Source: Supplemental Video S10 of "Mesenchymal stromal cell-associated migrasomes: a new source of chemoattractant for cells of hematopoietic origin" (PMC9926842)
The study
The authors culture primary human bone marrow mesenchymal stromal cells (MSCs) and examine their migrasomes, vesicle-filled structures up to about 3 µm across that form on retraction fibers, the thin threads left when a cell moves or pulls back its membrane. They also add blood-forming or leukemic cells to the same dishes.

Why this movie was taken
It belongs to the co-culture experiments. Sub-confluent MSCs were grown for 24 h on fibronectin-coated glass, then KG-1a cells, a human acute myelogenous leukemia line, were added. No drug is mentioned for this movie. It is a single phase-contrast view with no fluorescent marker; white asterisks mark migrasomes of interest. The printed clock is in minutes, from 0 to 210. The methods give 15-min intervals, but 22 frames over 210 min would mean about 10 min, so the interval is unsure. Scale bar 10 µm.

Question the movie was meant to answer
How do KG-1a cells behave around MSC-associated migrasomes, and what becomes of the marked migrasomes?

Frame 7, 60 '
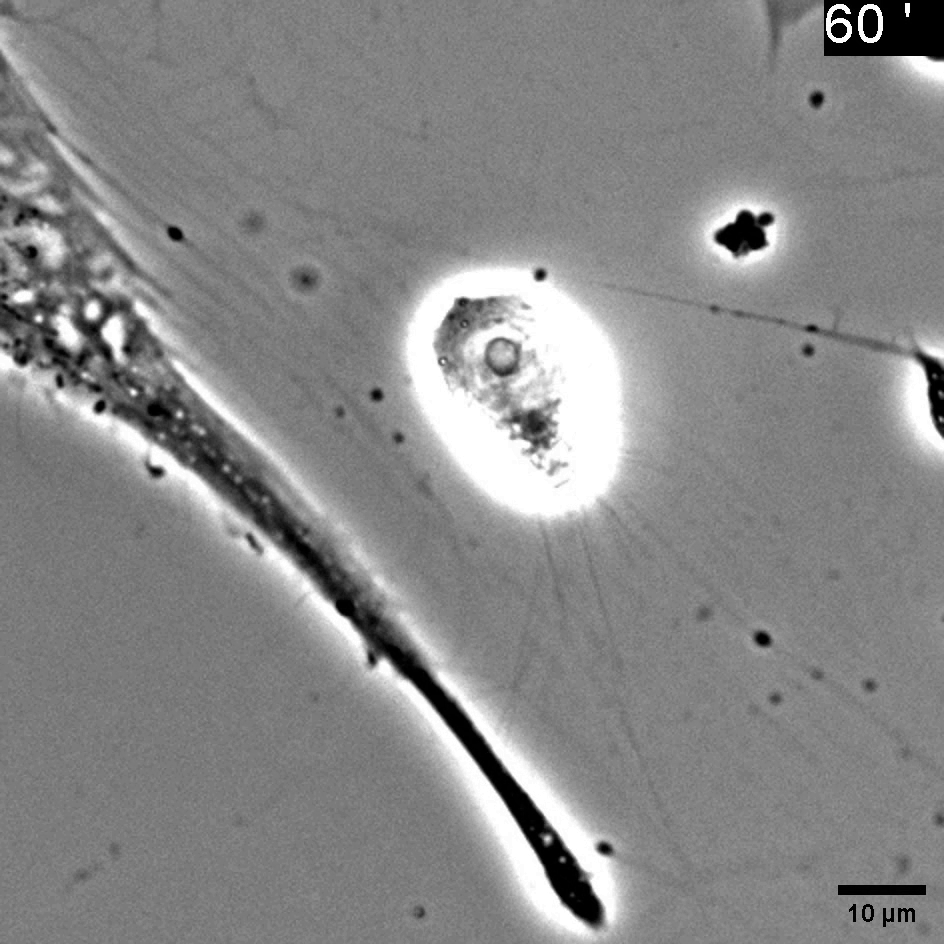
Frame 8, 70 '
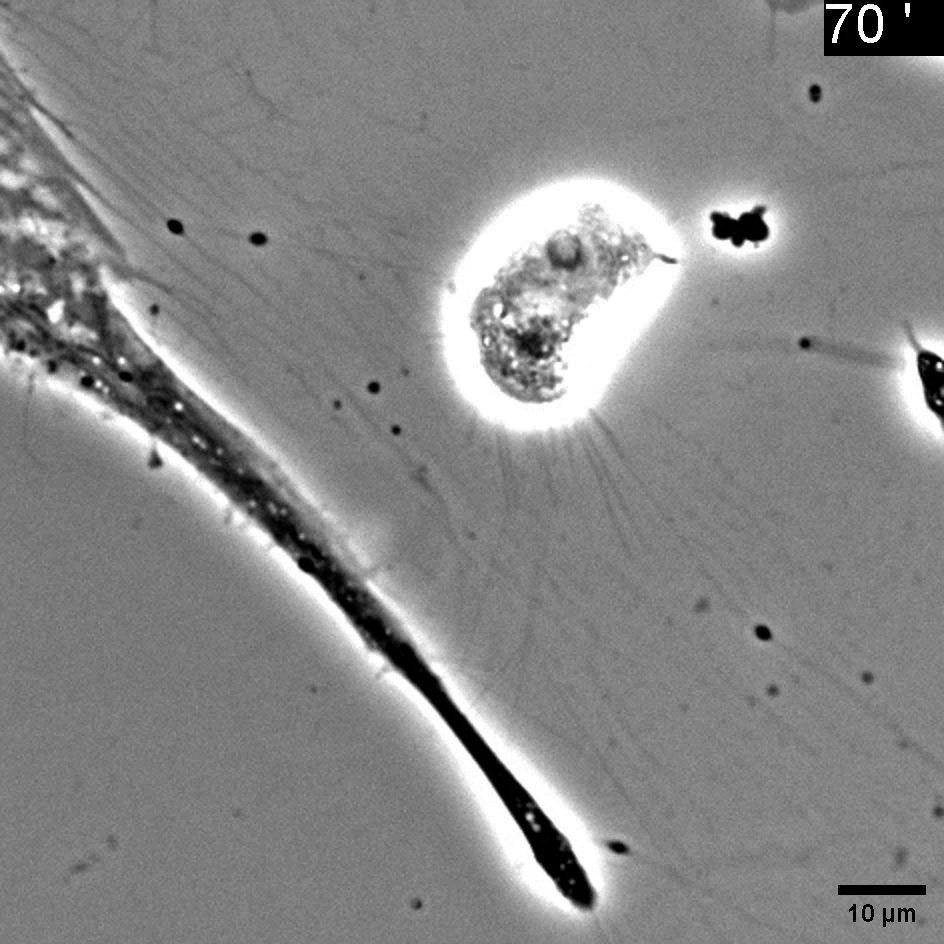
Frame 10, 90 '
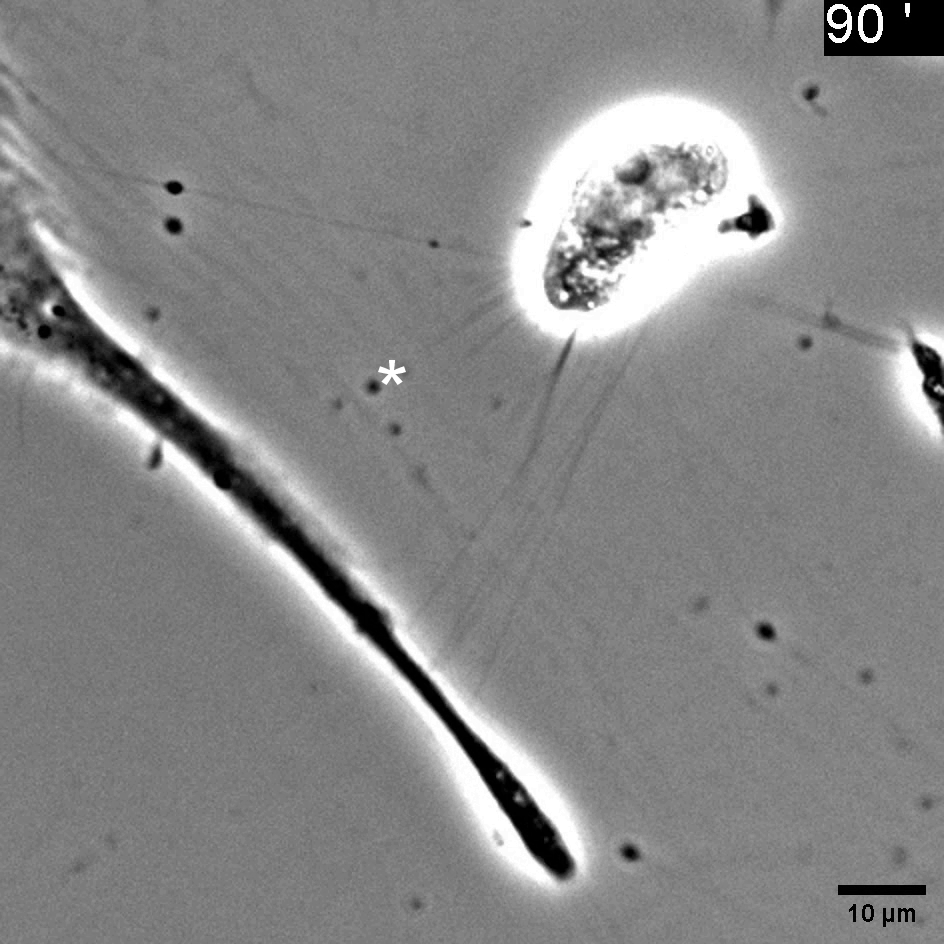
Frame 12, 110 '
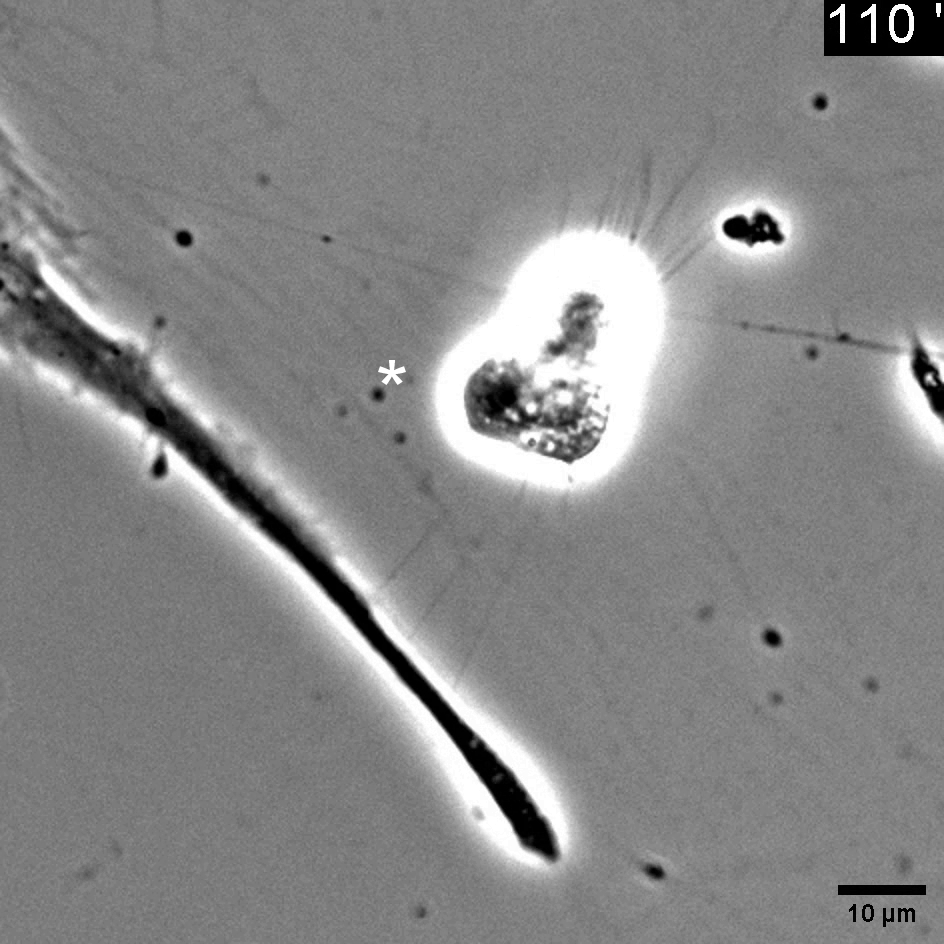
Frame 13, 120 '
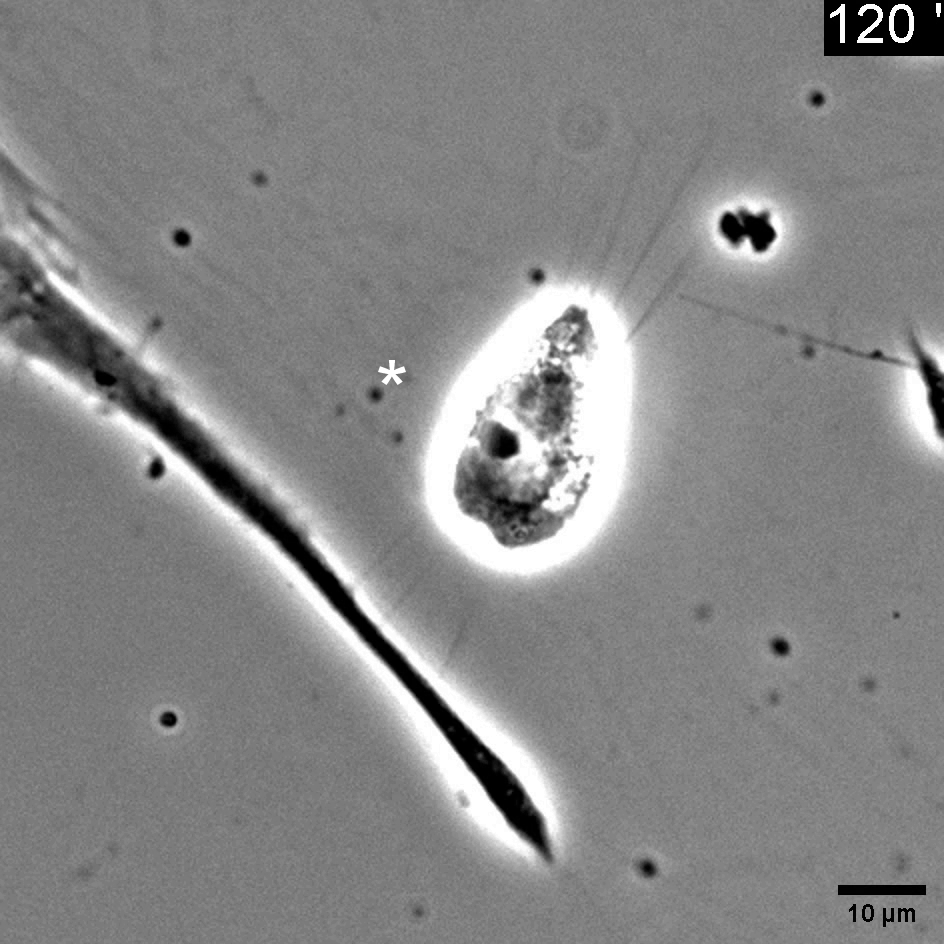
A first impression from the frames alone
One leukemic cell removes some bodies but leaves another of similar size untouched after about 40 min of cover. Seen: the body is reached at 60', hidden 70-110', and back at its original place from 120' to the end. Leukemic threads swing past it at 180-200' and it does not move. Both marked migrasomes, and the second one's two small neighbours, are missing after shorter encounters. Size and duration of cover therefore do not predict removal. Inference: anchorage, membrane identity, or which part of the leukemic cell passes over (ruffling front or trailing rear) may decide it. The survivor could be a debris grain, or a migrasome held by more adhesions. The fields also differ in contact history, so selectivity is only suggested.

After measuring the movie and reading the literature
Leukemic cell clears some bodies, leaves others
One crawling leukemic cell passed over five tiny bodies whose fate could be followed: four were gone afterwards and one of similar size stayed where it was, but it was truly under the cell in only one frame, not for 40 minutes, and why it stayed is untested.

First, what was not tested. Nothing here labels a migrasome, measures contact height or offers inert beads, so why one body survives cannot be learned from this movie. One result also speaks against a contact effect: in S9, 10 of 61 uncovered detections vanished, against 1 of 4 covered bodies.

What is seen. A leukemic KG-1a cell crawls over ground strewn with bodies about 1.3 um wide. Five came under its dark body and can be followed: four disappeared and one stayed. The survivor sits within about 0.35 um of its earlier place, with unchanged contrast and a width like that of the marked bodies. Leukemic threads later cross it without moving it.

The '40 minutes of cover' does not hold. In phase contrast the rounded cell wears a wide bright halo. The survivor is hidden for five frames, but it lies inside the dark cell body only at 70' and outside it in the other four. The second marked body and its two neighbours were under the cell for two or three frames. The survivor therefore did not receive longer cover than the removed bodies. Still, the first marked body was lost after one frame at shallower depth, so cover does not explain everything.

Mixed outcomes recur. In S11, two of five covered bodies were lost and none of 17 at or beyond the edge; the Fisher p of 0.043 is post hoc and the bodies share one cell. In S9, three of four covered bodies stayed, one after five hidden frames. CD34+ cells left the body in place in four of four passages followed by eye.

One pale body appears behind the cell at 190' where none was seen up to 160'. It may have been carried there, or have settled or been shed; its identity is undecided. Disappearance and uptake should therefore not be equated without a label.

Fig. 5K shows this movie and marks only two vanished bodies. 'Selectively' in the paper compares cell types. The nearest opened papers already say migrasomes may be engulfed, rupture, stay or be transported, and that cancer cells engulf anchored fibroblast tracks. What remains new is a small body-by-body count.

My reading, by inference: removal by KG-1a cells is incomplete. Brief contact or firmer attachment are the likeliest reasons for the survivor; debris is possible. It is a caution about the uptake claim, limited to three KG-1a movies and 14 covered bodies.

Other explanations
1) S is debris or another non-migrasome, not recognised (about 0.15). For: no visible fiber link, very dark. Against: same diameter as the marked bodies; none is labelled.
2) Recognition by membrane composition (0.05): no marker or bead, so no direct support.
3) Spontaneous loss coinciding with passage: Fig. 5C, S8 and uncovered S9 losses (10 of 61) show it happens. Against in S10: M1, M2, n1, n2 persisted until covered; S11 uncovered 0 of 11.
4) Displacement rather than uptake: body N may be A or M2 carried rearwards, but may equally have settled or been shed; n=1, identity undecided because A's site is in halo.
5) Which cell region crossed (front or rear): not resolvable at 10-min sampling.

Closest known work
Nearest: PMC9926842 (source, opened): same movie; reports uptake by KG-1a and survival under CD34+ cells, not survival under KG-1a. Left as new: only the body-by-body count.
PMC11473597 (opened at passages): detached migrasomes are engulfed, or adhere to cells/matrix without being engulfed and stay or are transported; same range of fates, no comparison under one passing cell.
PMC10431708 (opened at passages): cancer cells pinch and engulf fibroblast tracks anchored by beta5 integrin; tubular tracks, different cells.
PMC9023195 (opened at passages): migrasomes are taken up or rupture; recipient mechanism unclear.
PMC5674152, PMC10397319 (search abstracts only): integrins in migrasome formation.

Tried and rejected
Whole-frame drift was unreliable and bottom-left patches failed to match. The fixed dot worked except in frame 15, where the match jumped and I set the offset by hand. The first cell mask failed in frame 8 and was redone. Gaussian fits under the halo are meaningless and unused. Dragging-off and replacement of S rejected: position and contrast unchanged. N = A tested in frame 22: inconclusive. S11 and S9 double detections merged by hand. My first report said the supplement's images were not viewable before I had tried; tried now. It also gave dark-body distances from the rough mask of; replaced by a check. S8 loss not counted.

